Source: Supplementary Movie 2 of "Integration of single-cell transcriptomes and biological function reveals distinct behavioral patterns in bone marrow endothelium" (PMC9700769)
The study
The authors use tamoxifen-induced Tie2-CreERT2;Rosa26-tdTomato reporter mice to trace, profile and culture primary endothelial cells, here from adult mouse bone marrow, and ask how these cells behave in culture.

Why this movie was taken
It follows labelled cells during the first culture (passage 0) of unsorted whole bone marrow, plated on collagen- or gelatin-coated dishes in endothelial growth medium. Red is tdTomato, marking Tie2-lineage endothelial cells; other marrow cells (blood and mesenchymal cells) share the dish but are unlabelled and not seen. Single panel inside a dashed white frame. It is a series of snapshots, with about five distinct images, each held for many frames, not continuous filming; the day is printed at top left, from Day 2 to Day 11. The interval between snapshots is not given. A yellow arrowhead in the first image marks a small red object; the paper does not explain the arrowhead. A scale bar appears in the last frame; its length is not stated.

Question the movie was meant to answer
What happens to individual labelled endothelial cells over days in whole bone marrow culture?

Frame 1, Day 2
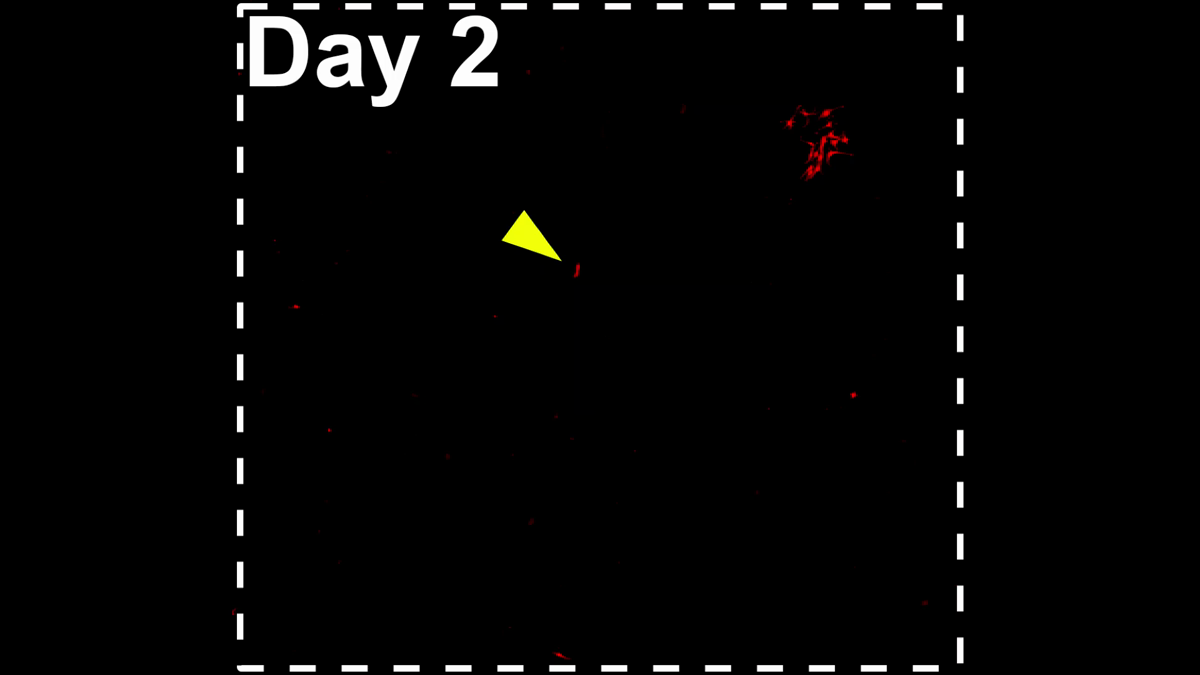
Bone marrow endothelial cells line the sinusoids and arterioles of the marrow, where flow, matrix and neighbouring cells normally keep most of them quiescent. Here tamoxifen has let Tie2-driven CreERT2 recombine the reporter, so tdTomato is a permanent mark that daughter cells inherit; it reports past Tie2 activity, not current endothelial identity, and Tie2 can also be active in some haematopoietic cells. Isolation breaks up the vessels, and survivors must grip collagen or gelatin through integrins, spread, and respond to growth factors in the medium, amid unlabelled blood and mesenchymal cells that may support or crowd them. The experiment asks whether individual labelled cells die, persist, migrate or found colonies.

At Day 2 labelled endothelial cells are rare and unevenly distributed. One group has already attached and spread, its cells elongated with thin processes and closely packed; it probably came from a vessel fragment that landed intact, though early division of a few founders cannot be excluded. The arrowhead picks out a small, slightly elongated, isolated object, probably a single cell that has begun to attach. The scattered compact dots could be unspread cells, dying cells or debris; whether they grow will help distinguish these.

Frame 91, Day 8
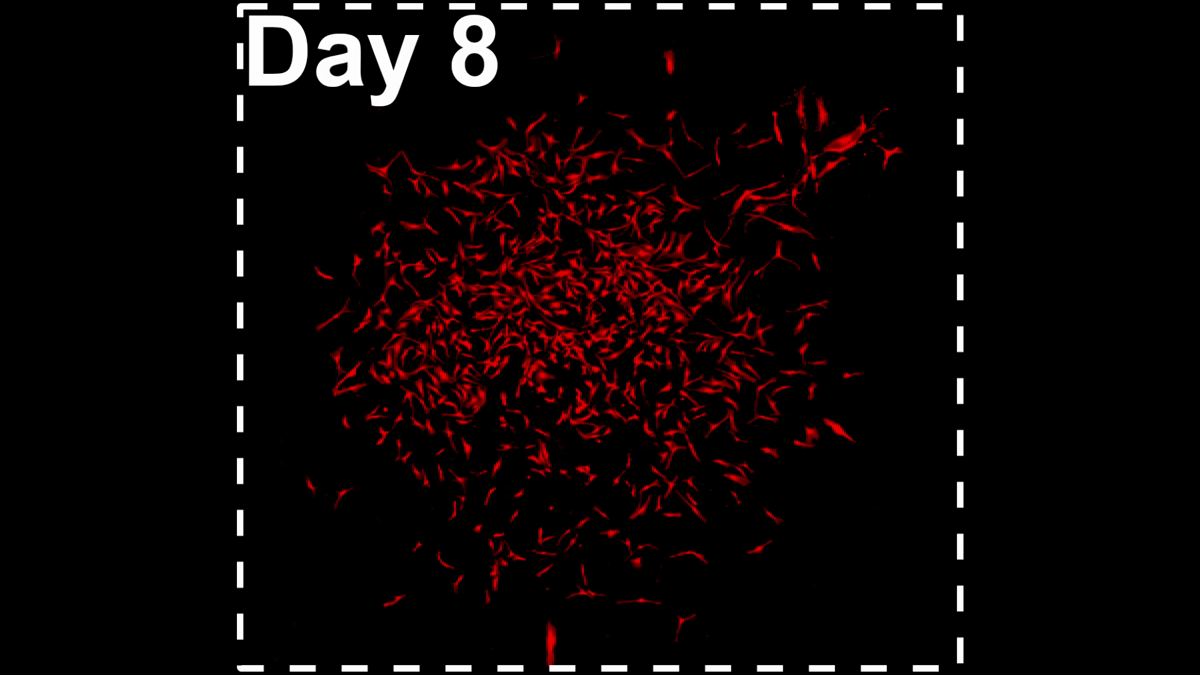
Between Day 2 and Day 8 one site of labelled endothelial cells proliferates massively, and the daily snapshots show the colony being built around the arrowhead cell. Four separated cells lie around its position on Day 3, about 20 line a crescent on Day 4, a loose disc of roughly 80 has formed by Day 5, and several hundred cells occupy a broad colony by Days 6 to 8. This makes the arrowhead cell the likely founder. Average growth is one doubling in about 15 hours, but it is front-loaded: one cell to about 20 in two days needs cycles near 11 hours, so either the founder divides exceptionally fast or nearby cells joined. Numbers then only about double to Day 7 and rise by roughly a quarter to Day 8, although overlap hides some cells. The young colony's cells are small, spindly and separated, with open space inside, so daughters probably crawl apart after dividing. The crescent may have curved round something unlabelled.

The early-spread group behaves differently. Its cells move apart, lengthen and broaden without clearly multiplying, and the colony's edge reaches them by Days 7 to 8. A few isolated labelled cells away from the colony also spread but found no colony; one became faint and fragmented by Day 6, probably dying. Early attachment therefore did not predict growth, suggesting that proliferative capacity is concentrated in rare cells.

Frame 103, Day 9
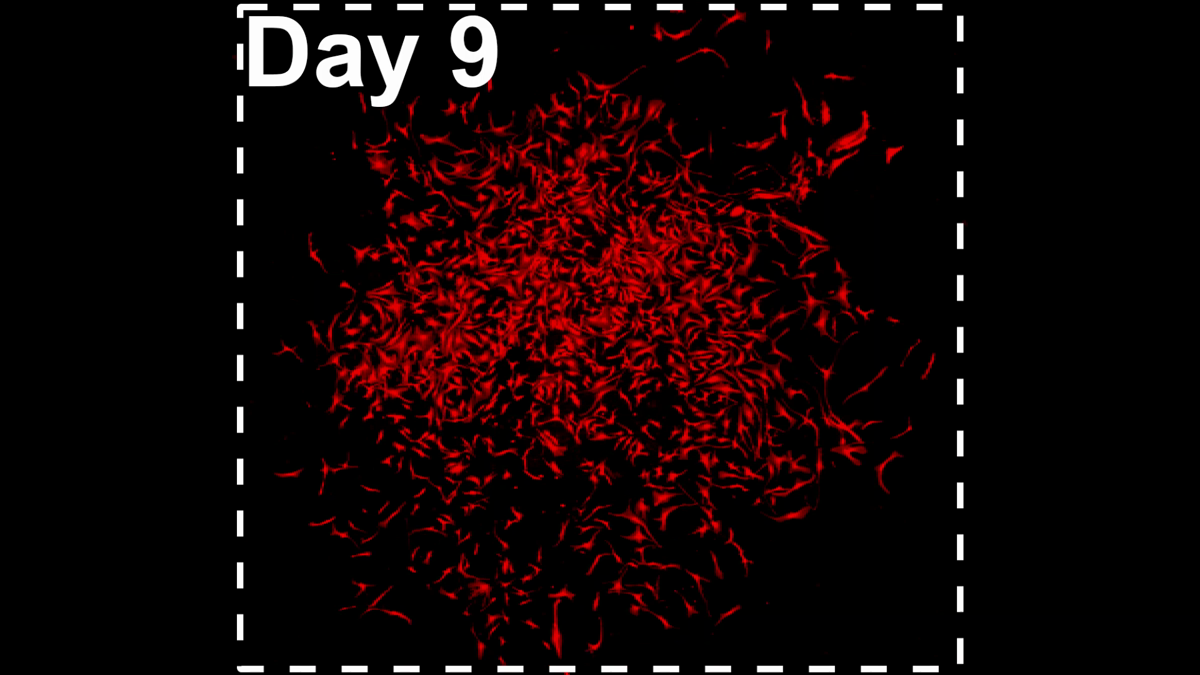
The colony is still growing about a week after its likely founder attached, but more slowly than in its first days. Countable labelled bodies rise about 1.4- to 1.65-fold in the day, less than one doubling and well short of a 15-hour cycle, although overlap hides some. Much of the gain is toward the margin: the occupied area grows by about 40 per cent (radius by nearly a fifth), with elongated cells scattered at the front, probably migrants and their daughters. In the centre, labelled coverage rises from about 45 to 67 per cent while countable bodies barely increase, so cells there are probably spreading as well as dividing; unresolved overlap or a brighter exposure could also contribute. Outward expansion and infilling therefore proceed together, and crowding has not stopped the colony as a whole.

Interior cells now touch and lie side by side in short streams and swirls, but remain spindly rather than cobblestone. They may still be motile, with junctions not yet mature; tdTomato cannot show this. The remaining dark gaps may be bare dish or unlabelled marrow cells.

The early-attached group has thinned to a few recognisable large cells near their former position, amid small labelled fragments. Some members were probably lost, though others may now be hidden among colony cells, and the survivors do not found a second colony.

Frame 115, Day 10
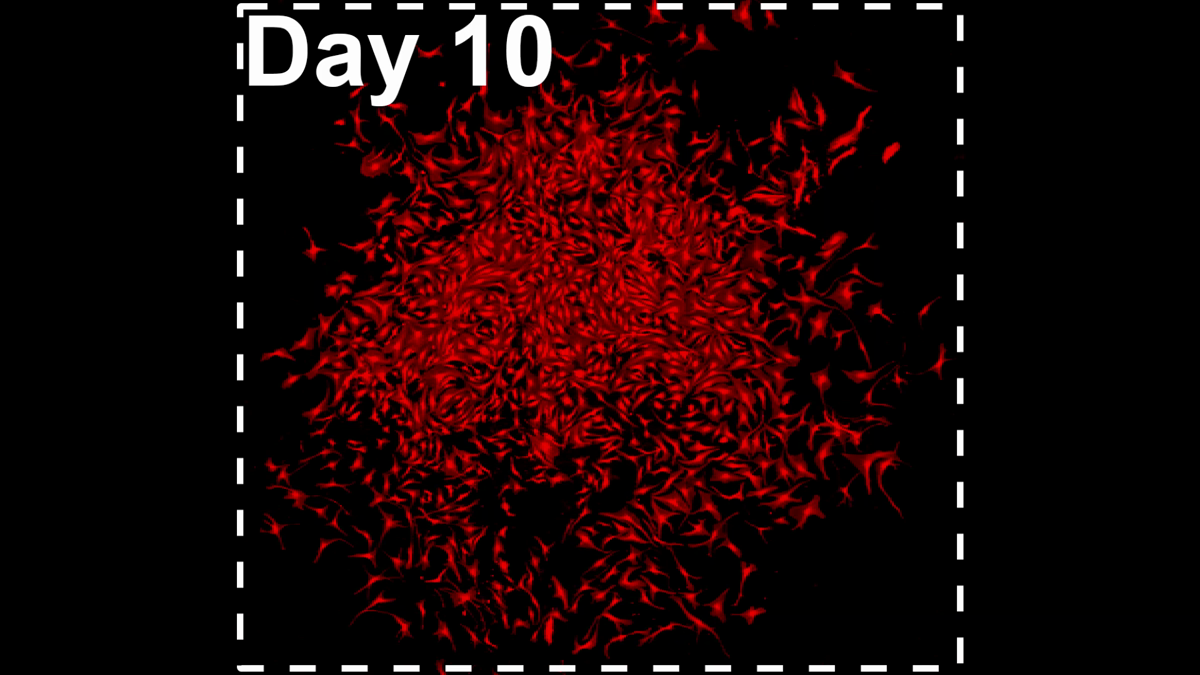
The colony is closing into a nearly continuous endothelial layer at its centre, mainly because its cells now cover more ground each. Labelled coverage there rises from about two thirds to nine tenths, and bright cell bodies sit within dimmer, flatter cytoplasm that abuts neighbouring cells. Countable bodies across the colony rise only about 10 to 20 per cent over the day. Overlap hides some divisions, but cell spreading probably contributes much of the gain in covered area. A brighter exposure could also reveal thin lamellae.

Packed cells align locally into streams and swirls, as crowded elongated cells do when neighbours constrain one another; a cobblestone sheet has still not formed. The outer boundary advances only modestly, its radius growing by about 8 per cent, with branched, broad-fronted cells at the rim, probably crawling into free space. A gap persists in the sparser lower half, perhaps occupied by unlabelled marrow cells.

A few large cells of the early-attached group remain in place without founding a second centre of growth, so their slow growth holds.

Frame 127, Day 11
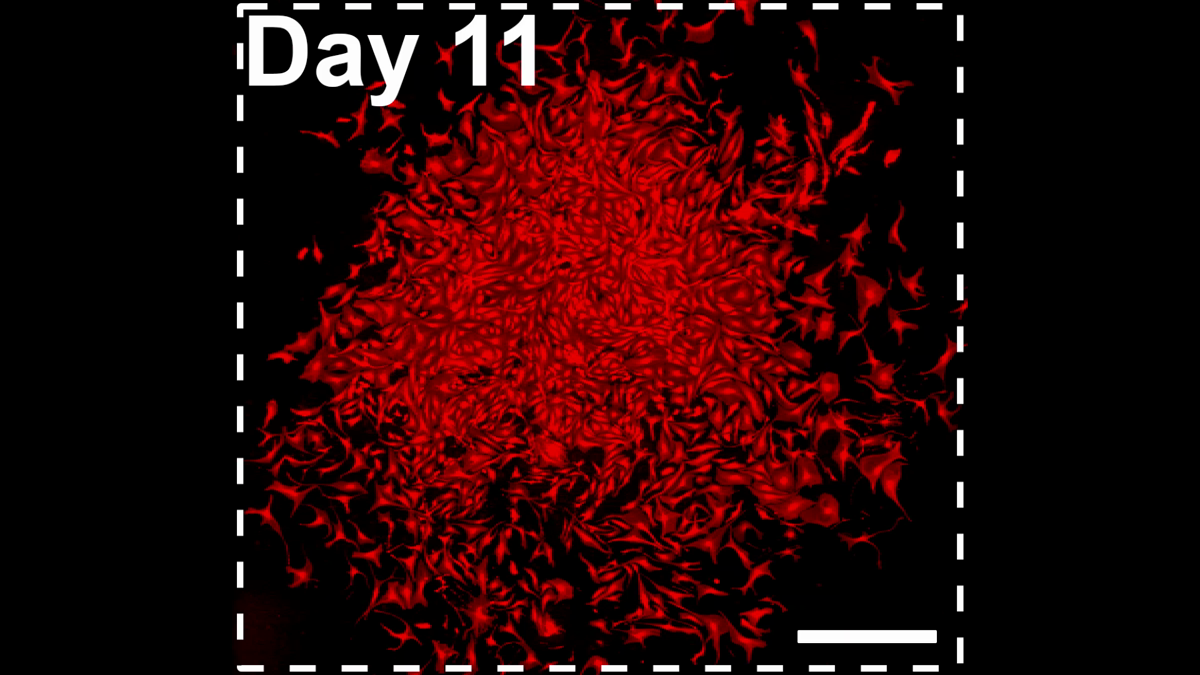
The centre and upper part of the colony are now confluent, while the lower part and rim remain open. Labelled cells cover about 99 per cent of the centre, where flattened cytoplasm abuts almost everywhere and cells stay aligned in streams; brighter patches may mean overlapping cells or a brighter exposure. The sparse lower gap is only partly colonised: spindly cells have raised its coverage from about 30 to 50 per cent, leaving dark spaces that may be bare dish or unlabelled marrow cells. Division, migration and spreading could all contribute.

Countable bodies rise by only about 13 to 24 per cent over the day, with the largest proportional gain in the outermost zone, and the occupied radius grows about 5 per cent. Together with the previous day's small rise, this fits slowing growth, although overlap in the packed centre hides cells. In other endothelial cultures VE-cadherin contacts and YAP1 regulation help impose contact inhibition (PMC12224917); whether that acts here cannot be judged from tdTomato.

Several rim cells are now much broader and flatter than their packed neighbours, probably because they have free matrix to grip, though some may be slower-cycling. A few large cells of the early group still lie beyond the rim with little sign of multiplying. The series therefore supports rare, highly proliferative labelled cells producing most of the growth, without proving that one founder made the whole colony.

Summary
Marrow endothelial cells removed from their vessels must grip new matrix, survive and re-enter the cell cycle. Inherited tdTomato marks cells with past Tie2 activity, and their descendants. On Day 2 the survivors are rare: a spread cluster, a small isolated cell at the arrowhead and scattered dots. Daily snapshots then show four separated cells around the arrowhead site on Day 3, about 20 in a crescent on Day 4, roughly 80 on Day 5 and several hundred small, spindly, mostly separated cells by Days 6 to 8. Growth is fastest before Day 6 and then appears to slow. By Day 9 the colony expands and fills in together, with less than one doubling in the day. By Day 10 most of the centre is covered by aligned, abutting cells, with spreading probably contributing much of the gain. By Day 11 the centre is confluent, but the lower part is only about half covered and broad, flat cells lie at parts of the rim. Overlap hides some cells in the crowded stages, and brighter exposure may exaggerate late coverage. The early cluster's cells enlarge without obvious multiplication, and few remain recognisable by Day 9.

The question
Labelled endothelial cells meet unequal fates. The arrowhead cell probably founds a large, expanding colony; the early-spread cluster enlarges, thins out and leaves a few persistent large cells; some isolated labelled cells spread without founding colonies, and one appears to fragment and disappear. The movie answers the question well at daily resolution: the colony can be followed from one cell through four and about 20 to hundreds. Clonal origin is supported but not proven, because one colour and one image per day cannot separate lineages, the four Day 3 cells are already far apart, and neighbours could have joined. Individual divisions and the influence of unlabelled marrow cells cannot be seen.

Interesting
1. Early spreading did not predict growth. The study's Supplementary Movie 1, of the same kind of culture, shows a dense colony of small cells beside larger, elongated cells that join into cords, so the arrowhead cell and the cluster may represent two endothelial types; mature or stressed cluster cells are another possibility. In other mouse endothelium, only a small subset expands clonally while most cells divide little (PMC3473016). I am fairly confident of the difference in growth, but unsure of its cause. Multicolour (Confetti) tracing, hourly imaging from Day 2, EdU and a senescence marker would test it.

2. The colony's cells were dispersed and spindly until Day 8, then formed streams without a cobblestone sheet. They could be motile with immature junctions, partly mesenchymal, or another Tie2-lineage cell type. The shape is clear; its meaning is uncertain. Staining for VE-cadherin, CD31, ERG, αSMA and CD45 on Days 5, 8 and 11 would separate these.

3. Apparent growth slows from a roughly threefold daily increase up to Day 6 to less than 1.25-fold by Days 10 and 11, and the first slowing comes while cells still have gaps between them. Overlap explains part of it, but limiting growth factors or founder-lineage ageing could add to contact inhibition. I am moderately confident of slowing and unsure of its size. Nuclear labelling with EdU mapped from centre to rim, with and without fresh medium, would test it and show whether the broad rim cells are leaving the cycle or simply have free space.

